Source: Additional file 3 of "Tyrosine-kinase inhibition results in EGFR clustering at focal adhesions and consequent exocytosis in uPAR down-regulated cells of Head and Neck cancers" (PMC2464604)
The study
The authors take ACCS, a human line described as adenoid cystic carcinoma, and ACCS-AS, the same line stably transfected with antisense to lower the urokinase receptor uPAR. They treat the cells with gefitinib, an inhibitor of the EGFR tyrosine kinase, and compare them with NA-SCC, a tongue squamous carcinoma line.

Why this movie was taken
It is one of two time-lapse movies of ACCS-AS cells under gefitinib; another shows NA-SCC. Cells were plated overnight in serum-free medium on non-coated dishes and washed; fresh serum-free medium was added, then 3.75 µM gefitinib, and filming started at 37 °C. Single phase-contrast view, greyscale, with no fluorescent marker. Images are stated to be 5 min apart; the file has 535 frames but only about 166 distinct ones, so many are repeats. No clock or scale bar is visible in the frames supplied, and total duration is not stated.

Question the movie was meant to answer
Does the appearance or behaviour of ACCS-AS cells change over time in gefitinib, and if so, how and when?

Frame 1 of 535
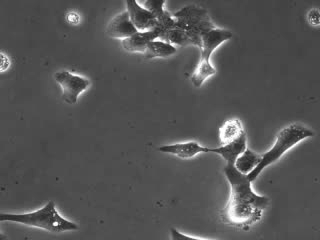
These human carcinoma cells are attached to bare plastic without serum, so they hold on through whatever matrix they deposited overnight, using integrins coupled to actin. In other carcinoma cells, uPAR on the surface binds urokinase, associates with integrins and can help activate EGFR, whose kinase feeds ERK and Akt signalling for motility, growth and survival. Here antisense has lowered uPAR, and gefitinib blocks the EGFR kinase by competing with ATP. The movie asks whether cells with both inputs reduced change their shape, movement, contacts or survival, and when.

At the start most cells are well spread and phase-dark, so adhesion is largely intact. One group forms a tight epithelial-like island, with one cell extending from its edge on a narrow neck. A looser group stays joined by thin processes, and solitary cells are angular or drawn out into long tails, shapes that suggest traction and possible migration, though one frame cannot show movement.

Several cells are rounded and refractile, one sitting on the looser group and another at its lower end with a granular, knobbly margin. They could be in mitosis, poorly attached or dying. Since filming began just after drug addition, I take this as the baseline rather than a gefitinib effect.

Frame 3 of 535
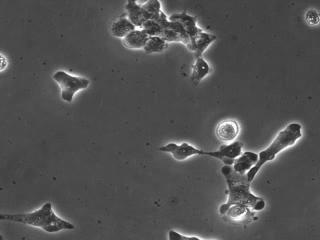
The cells have abruptly given up spread area, all of it between the first two images (5 minutes if they are consecutive); the third frame only repeats the second image. Island cells draw in and round up into separate lobes but keep their contacts, while the cell on the neck shortens. In the looser group, smooth dark bulges appear at the corners and along the processes, and the broad tip of the elongated cell pulls back to a blunt end.

This looks like loss of lamellae with actomyosin contraction. The bulges are probably blebs, where pressure pushes membrane off the cortex, or local swelling. The perched round cell has become smooth-edged, and one loose cell is gone, probably drifted away.

Blocking EGFR kinase could quickly reduce Rac-driven protrusion, but medium exchange, cooling or a pH shift could also do this, and sharper focus exaggerates edges. Most cells remain attached, so this is retraction, not demonstrated death.

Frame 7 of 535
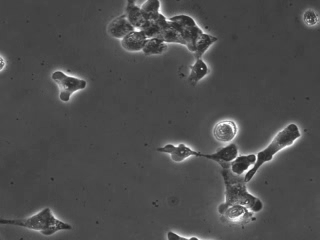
The cells are now blebbing actively. Bulges come and go while the cell bodies hold their positions, which favours blebs over simple swelling. The large cell of the looser group has lost the dark bulge at its upper corner and the small one on its flank, but keeps the one at its lower corner. The solitary three-cornered cell now ends in three rounded knobs, the dark cell beside the elongated one has grown a new knob, and part of the island's spiky margin has become a smooth dome.

Blebs elsewhere form when myosin-driven pressure lifts membrane off a weak cortex, and retract as actin and myosin reassemble beneath it. That probably happens here, with little lamellar protrusion to compete. Retraction implies working actomyosin and probably ATP, so these cells look stressed rather than dead, though apoptotic cells can also bleb.

Gefitinib and handling remain possible causes.

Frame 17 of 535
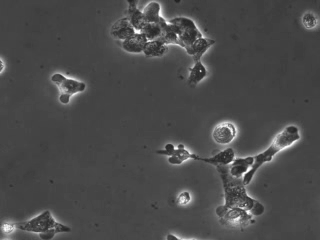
The blebs are now persisting and growing rather than cycling. The large cell of the looser group keeps both lower-corner bulges, which become bigger, paler and sharply set off from its granular body. Its neighbour on the thin process carries three separate knobs, the three-cornered cell's knobs round up on narrower necks, and the spread cell with the long tail grows a smooth bulge from its underside. A faint new bleb sits on the cell linking the looser group.

These blebs probably fill with cytosol while organelles stay behind. In other cells, a bleb that cannot rebuild its cortical actin stays inflated, and falling ATP or failing ion and water control can do this. So I would soften my claim that retraction showed healthy actomyosin.

The cell bodies and processes barely shift, so the cells are anchored but not migrating. Small refractile cells or fragments enter the view, one beside the tail and one near the looser group; they probably drifted in. Permanent injury, and gefitinib as its cause, remain unproven.

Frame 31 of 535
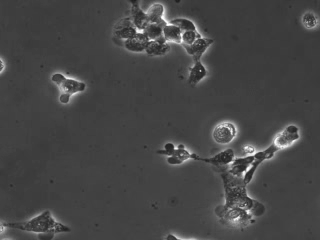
The injury-like change is spreading into the island while existing blebs lose contrast rather than retract. The large cell's lower bulges, the bleb beneath the tailed cell and the three-cornered cell's lower knob all turn paler. Pale, smooth caps swell at the island's left edge and upper lobe. On its right side, two compact bodies become sharply outlined beneath a domed membrane, one of them late in this interval.

Paler blebs probably hold more dilute cytosol, as water enters or protein leaks out, while denser contents draw inward. That fits failing volume control or a weakened membrane better than apoptosis, since no cell visibly fragments, but without a permeability dye I cannot call it death. The elongated cell's body thickens and becomes more refractile as its process beads, suggesting contraction or cytoskeletal breakdown there.

The response is uneven: the neighbour on the thin process keeps its dark knobs. Attachments hold, with no migration. The small refractile bodies come and go, supporting drift.

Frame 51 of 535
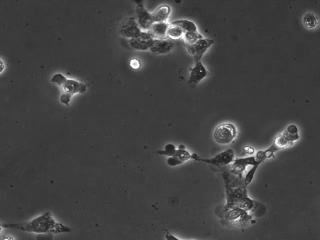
The cells are now diverging: one island cell rounds up while others may be regaining some surface activity. The blocky cell right of the island's centre contracts rapidly into a bright, refractile sphere early on, then becomes smaller and sharper. It has probably lost much of its grip on the plastic; detachment or early death could explain this, as could mitotic rounding, but I see no chromosome plate or division. The left lobes and upper lobe shift toward it while the right side stays put, so intact cell contacts probably transmit tension as the island compacts.

The three-cornered cell's lower knob extends a fine point and its right corner becomes ragged, while the cell at the lower margin gains a thin spike. If these are actin-based, not every cell is irreversibly injured, which tempers my picture of spreading failure. Yet the large cell's lower blebs fade further, and the elongated cell's process beads more strongly. The bright body near the island appears suddenly, so it probably drifted in.

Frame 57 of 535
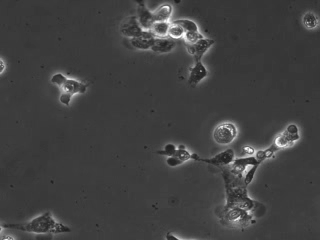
The island is still compacting slowly while most of the other cells hold still. Its left and lower lobes and its upper lobe edge further toward the rounded cell, but the right-hand cells and the one on the neck stay in place. The moving cells have probably lost grip on the plastic while their contacts hold, so residual tension draws them toward the better-anchored side; passive recoil of a weakened sheet would look similar. The rounded cell stays a single sphere with no sign of division.

The cell at the lower margin has lost its thin spike and now ends bluntly, so the regained surface activity I suggested earlier was at best brief there. The three-cornered cell keeps its fine point, which could be active protrusion or just a strand left attached. The large cell's pale blebs and its neighbour's dark knobs persist without cycling, consistent with stalled cortical repair. The bright body below the island vanishes without leaving fragments, which fits drift and not local death.

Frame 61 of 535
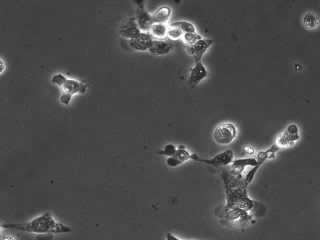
The island's compaction reverses on its left side as a second cell rounds up. In this one step the left, lower and upper lobes spring back outward, away from the rounded cell, undoing about the last ten minutes of their drift, while the right-hand cells, their pointed corner and the cell on the neck hold their place. A contact or adhesion that kept the sheet stretched probably gave way, so the lobes recoiled elastically. The neighbour on the lobe side of the rounded cell, until now a dark body pressed against it, gains a broad bright rim at the same time, so its own rounding and loss of grip may have released the tension. The whole field also brightens, so a small disturbance or refocusing could contribute.

The first rounded cell stays a single small sphere without dividing. The right-hand cells still look the better-anchored side.

The elongated cell's process beads look angular, suggesting continued local collapse. Elsewhere blebs persist with little change, so injury looks slow and uneven. The small body at the right probably drifted in.

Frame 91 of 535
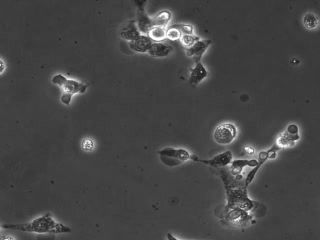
The cell on the thin process, which had held its dark knobs longest, now loses them to membrane swelling. Its small upper knob goes first and the lower one enlarges and pales; by the end, one smooth, pale blister lies along the dark, narrowed body. The separate blebs have probably merged as membrane lifted off a failing cortex and water entered. This matches the large cell's earlier course, so the cells seem to share a response on different timetables, favouring volume failure over classical apoptosis, though death is untested.

In the island, the neighbour that began rounding after the first rounded cell condenses into a larger, smooth oval with a bright rim, while the first stays a smaller, tight sphere beside it, and the domed cell's contents condense into a bright body. Neither rounded cell respreads or divides. Fresh round knobs in the looser group show that blebbing continues, and the bleb beneath the tailed cell widens and pales although its body barely changes. The granular sphere in open space arrives abruptly, probably by drift.

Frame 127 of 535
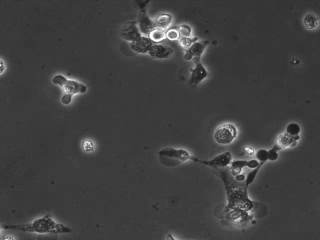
The elongated cell now seems to be joining the swelling response. Its terminal knob enlarges and darkens progressively, then the two beads on its process turn abruptly into larger, smooth, dark spheres late in the interval, while its body loses refractility. In phase contrast, thick, dense material can look refractile and then dark as it dilutes, so I read this as water entering blebs with a failing cortex. The beads therefore look like a stage of swelling, not only process collapse.

The three-cornered cell pulls in its ragged right tip, which becomes a smooth knob, so the protrusion I suggested earlier did not last there. In the island, the right-hand cell contracts and forms a rounded knob near its neck, and the domed cell's membrane balloons around its contents. Both bright spheres stay undivided. The tailed cell's body barely changes, but the bleb beneath it keeps widening and fading. Injury is still spreading cell by cell without migration; death remains untested.

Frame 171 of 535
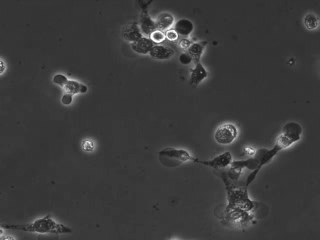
The swelling now runs through a repeatable sequence, with compact knobs enlarging into smooth dark spheres and then expanding and paling. In the elongated cell, the two process beads merge early and fade into a broad, pale blister. Its terminal knob follows more slowly, and the remaining granular body shrinks. Knobs in the looser group darken, then pale late in the interval.

Two island sites reach the dark stage midway. The domed cell becomes a large sphere that is starting to pale, and the right-hand cell's knob balloons from its flank. This probably reflects water entering membrane no longer held by cortex, then dilution or leakage of cytosol. It suggests failing ion balance or ATP supply, though neither is measured. The domed cell's earlier condensation therefore looks like a step before swelling, not a stable endpoint.

The bright spheres, three-cornered cell and tailed cell change little, so timing remains cell-specific. A drifting bright pair leaves no trace. Gefitinib could drive this, but serum withdrawal remains possible without an untreated control.

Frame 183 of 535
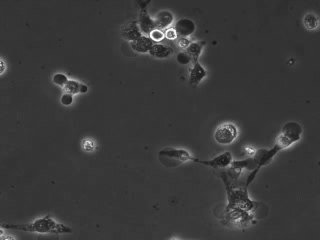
The volume failure is advancing slowly, still mainly in the island, while the looser group and the tailed cell barely change. The domed cell's dark sphere enlarges slightly and pales, and the right-hand cell's knob does the same as it pushes further from its flank. Both follow the earlier sequence of swelling, then dilution or leakage of cytosol. The upper lobe's membrane becomes smoother and more uniform above its contents, probably because it is separating there too.

The first rounded cell, the smaller of the two bright spheres, turns from round to slightly lobed but does not divide or fragment. Small blebs or shrinkage could explain that; apoptosis cannot be excluded. The rounded cells and lower lobes shift together by a small amount, so contacts still appear to transmit tension or passive recoil.

The three-cornered cell's knobs darken modestly with little growth, perhaps an early step toward the same swelling. Body positions elsewhere hold, so there is injury without migration.

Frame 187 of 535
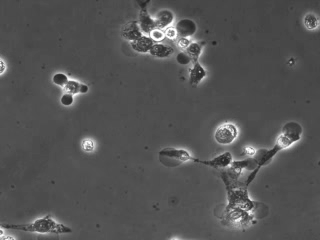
The cells are essentially unchanged over this short interval. The whole field brightens at once, background included, so paler blebs here cannot be read as further dilution or leakage of cytosol.

The domed cell's sphere may widen very slightly, which would fit continued slow water entry. The right-hand cell's knob, the three-cornered cell's knobs and the blisters of the looser group keep their size. None of them retracts, so cortical repair still appears stalled, and none bursts, so the swollen membranes still hold their shape, though they could be leaky.

The smaller bright sphere, the first cell to round, remains a single compact body and keeps its knobbly margin. Its lobing has not progressed to fragmentation, but this is too brief to exclude apoptosis. The tailed cell and the cell on the neck stay anchored without protruding or migrating, consistent with injury that advances slowly and unevenly.

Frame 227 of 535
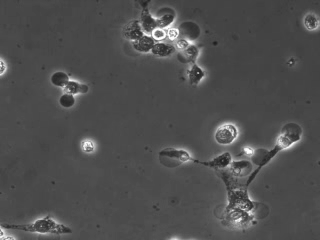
Volume failure now overtakes the three-cornered cell, as its earlier darkening suggested. Its upper and lower knobs swell steadily while the right one pales, even though the background stays even, which fits water entry and then dilution or leakage of cytosol. In the island, the right-hand cell's dark knob expands and fades into a blister against its body, and the domed cell's sphere enlarges and pales. The upper lobe's membrane lifts into a smooth cap as its contents compact below.

The dark cell that links the large cell to the elongated one changes faster: partway through, its flank becomes an oval blister around dense contents, probably where membrane separates suddenly from a weakened cortex. Older blisters neither retract nor visibly burst.

The first rounded cell of the island behaves differently. Its knobbly outline keeps changing from image to image, with small bumps at shifting places on its margin. That looks like continued surface blebbing, which would need some working cortex; shrinkage could contribute and apoptosis remains possible. The tailed cell's body stays spread while the blister beneath it thins to a faint outline, so the cells differ in how they respond or when.

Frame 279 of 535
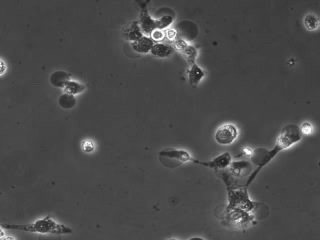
Some blisters are now disappearing, not just paling. The right-hand island cell's broad blister fades into its surroundings by about midway, leaving a narrower body, and the three-cornered cell's right knob thins until only a pointed corner is left late on. Both go gradually, over tens of minutes, which fits leakage of the contents until the blister collapses or matches the medium better than a single burst. Retraction by a rebuilt cortex seems less likely while neighbouring blisters keep swelling. My picture of old blisters simply persisting therefore no longer covers every cell.

The three-cornered cell's other two knobs enlarge slightly and pale, as does the domed cell's sphere. In the elongated cell's terminal sphere, the dark dense patch fades only partly, which fits slow dilution or mixing of its contents. These gradual changes support continuing water entry or protein leakage, though permeability is unmeasured.

The rounded island cells neither respread nor divide, and the tailed cell still barely changes. The granular sphere beside the elongated cell's tip appears abruptly, so it probably drifted in.

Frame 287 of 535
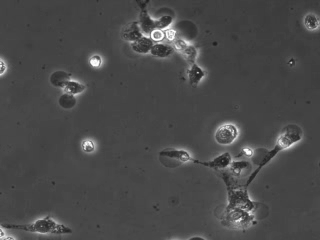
The attached cells have reached a near-standstill, with swelling too slow to show over this short interval. The three-cornered cell keeps its two large knobs, the domed cell keeps its sphere, and the looser group's blisters neither retract nor collapse. Their cortex therefore shows no sign of repair, and the blister losses seen earlier have not become a general wave of rupture.

The granular sphere leaves the elongated cell's tip at once and the cell does not move, so the two were not firmly attached, which supports drift. Single bright bodies then appear in open space, first below the neck cell and later near the three-cornered cell. They could be the same loose cell carried along, but its path between images is unseen.

The elongated cell's terminal swelling still has a pale cap over denser contents, so mixing there is incomplete. The first rounded cell of the island, the smaller sphere, looks more angular, perhaps from slight shrinkage, without fragmenting. The tailed cell remains spread.

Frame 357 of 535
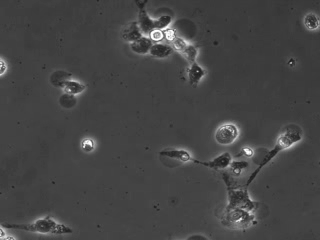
The attached cells are mostly losing contrast from blisters they already have, and the dark cell linking the large cell to the elongated one loses its blister outright. Its oval membrane fades within about a quarter of an hour early in the interval and no longer surrounds the dense body, leaving a narrow dark remnant with a small bright vesicle. The membrane probably ruptured or leaked until it matched the medium, as I suggested for the right-hand island cell; a rebuilt cortex seems unlikely, because the body does not respread.

The three-cornered cell's knobs, the large cell's lower blisters and the domed cell's sphere fade with little further growth. That suggests leakage or dilution now outweighs swelling, though permeability remains untested.

The island's first rounded cell, already knobbly, grows more so early on, with tiny dark vesicles at its edge, but does not split. Blebbing, shrinkage or apoptosis could explain this, but not division. The tailed cell stays spread, though its short end looks more speckled, possibly from vacuoles. The loose bright body near the three-cornered cell vanishes at once, which supports drift, while the granular cell lying in open space below it stays put and is probably lightly attached.

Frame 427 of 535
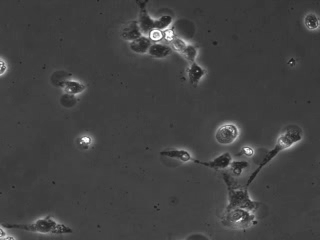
The attached cells have almost stopped changing, and the clearest event is in the loose rounded cell near the three-cornered cell. Its bright crescent breaks up into a granular mass around the middle of the interval. By the end only a smaller bright cap remains beside a dimmer, paler body. It probably lost dense cytoplasm to water entry or leakage as its membrane failed, although rotation of a loosely held cell could also expose a different face. It stays nearly in place, so it is probably lightly attached.

The linking cell's small vesicle dims, consistent with dilution or leakage of its contents. The large knobs and blisters elsewhere barely change, so most osmotic swelling seems to have run its course. No blister-bearing cell respreads, which argues against recovery. The island's first rounded cell stays knobbly without splitting, and the tailed cell remains spread but does not migrate, so its viability is uncertain.

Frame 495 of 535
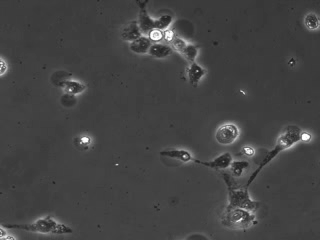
The attached cells have almost reached an end state: they no longer swell noticeably, protrude or migrate, and only slow internal change continues. In the elongated cell's terminal swelling, the boundary between the pale cap and denser contents softens, and the swelling becomes more evenly granular. This probably reflects mixing and dilution through a weak or leaky membrane, extending the incomplete mixing I noted earlier. The pale oval cell beside the island's first rounded cell also loses some of its refractile outline, consistent with a similar loss of dense cytoplasm.

The compact, highly refractile body at the elongated cell's tip arrives abruptly about midway, then stays. No bud precedes it and the cell loses no matching volume, so a drifting cell or fragment probably lodged there.

The three-cornered cell's knobs and the looser group's blisters neither retract nor rupture. The tailed cell remains spread, which shows retained attachment but not viability.

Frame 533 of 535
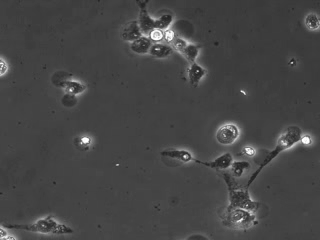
The attached cells have reached a standstill in shape: none protrudes, respreads, divides or migrates, and the blisters of the three-cornered cell, the domed cell and the looser group neither grow nor collapse. Volume changes have probably run to completion, with water and solutes near balance across weak or leaky membranes. Stillness alone cannot separate death from deep arrest.

Inside the cells, slow change continues. A small refractile granule in one of the island's lower cells becomes steadily larger and brighter, possibly lipid or condensed material collecting as the cytoplasm degrades; its nature is unknown. The compact bright body at the elongated cell's tip slides a short way along the tip early on and then stops while the cell stays put. That supports a loosely lodged cell or fragment, not a bud.

Over the movie, then, ACCS-AS cells retract and bleb almost at once, then swell, pale and stall on individual timetables. This resembles swelling-type injury more than classical apoptosis, though the knobbly island sphere remains ambiguous and the tailed cell stays spread. Without untreated or uPAR-intact controls here, neither gefitinib nor low uPAR can be assigned as the cause.

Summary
ACCS-AS cells grip plastic through adhesions coupled to actin. A contractile cortex and ion pumps normally hold their membrane and volume in check; in other cells, uPAR signals together with integrins and EGFR (PMC9045800), supporting adhesion and survival. Only cell shape and refractility are visible here. A new image appears every fifth frame, 107 in all; at 5 minutes each the movie spans about 8.8 hours, so one frame is about one minute.

Spread cells retract almost at once, by frame 3 (perhaps 5 minutes), and bleb. By frame 51 (about 55 minutes) blebs persist instead of cycling, island cells have compacted and one has rounded; its neighbour rounds from about frame 61, as the left lobes recoil. By frame 171 (about 2.9 hours) knobs have become large dark spheres or pale blisters, probably as water enters membrane no longer held by cortex. By frame 279 (about 4.7 hours) some blisters have faded away; the linking cell's goes by about frame 313 (5.2 hours). From about frame 427 (7 hours) little changes but internal granules. I saw no division, sustained migration or recovery.

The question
The movie answers partly. It shows clearly that appearance and behaviour change: retraction and early blebbing (frames 1 to 7), persistent blebs and rounding (17 to 61), swelling (91 to 227), blister fading or loss (227 to 357), then standstill (427 to 533). Attached cells respond on their own schedules; the tailed cell stays spread, though a bleb beneath it widens and fades. The pattern resembles swelling injury (oncosis elsewhere combines sodium influx, swelling and blebbing, PMC3513597) more than classical apoptosis, but death was not measured. The movie cannot assign the cause to gefitinib, low uPAR, serum withdrawal or handling, because this view has no pre-drug period or control. In the companion film of ACCS-AS cells in gefitinib, margins retract over roughly 10 to 20 minutes, not in one step, so handling or a longer first gap is a serious alternative here. A tested ACCS stock also matched T24 bladder carcinoma by DNA profile (PMC2698276), so salivary origin is doubtful.

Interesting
First, the three-cornered cell forms blisters at its former corners, and the elongated cell forms one at its broad tip (frames 1, 51, 171). Membrane there may detach because retracting adhesions leave a weak cortex. I am moderately sure of the placement but unsure of the cause. Imaging labelled actin, ezrin and paxillin, with a myosin inhibitor, would test it.

Second, neighbours fail an hour or more apart. The large free rounded cell never balloons, and the island's first rounded cell keeps shifting small knobs instead of swelling. Residual uPAR, energy reserves or cell-cycle state could differ, or some cells may already be dead. The asynchrony is clear; its basis is a guess. Single-cell uPAR staining after filming, with ATP and permeability reporters, would help.

Third, cell contacts and thin processes outlast volume control (frames 171 to 533), so adhesion need not mean viability. Retention is clear, but whether it is active is unknown. Propidium iodide, caspase-3 and LDH assays, osmotic protection and cadherin imaging would separate lysis, apoptosis and living arrest.

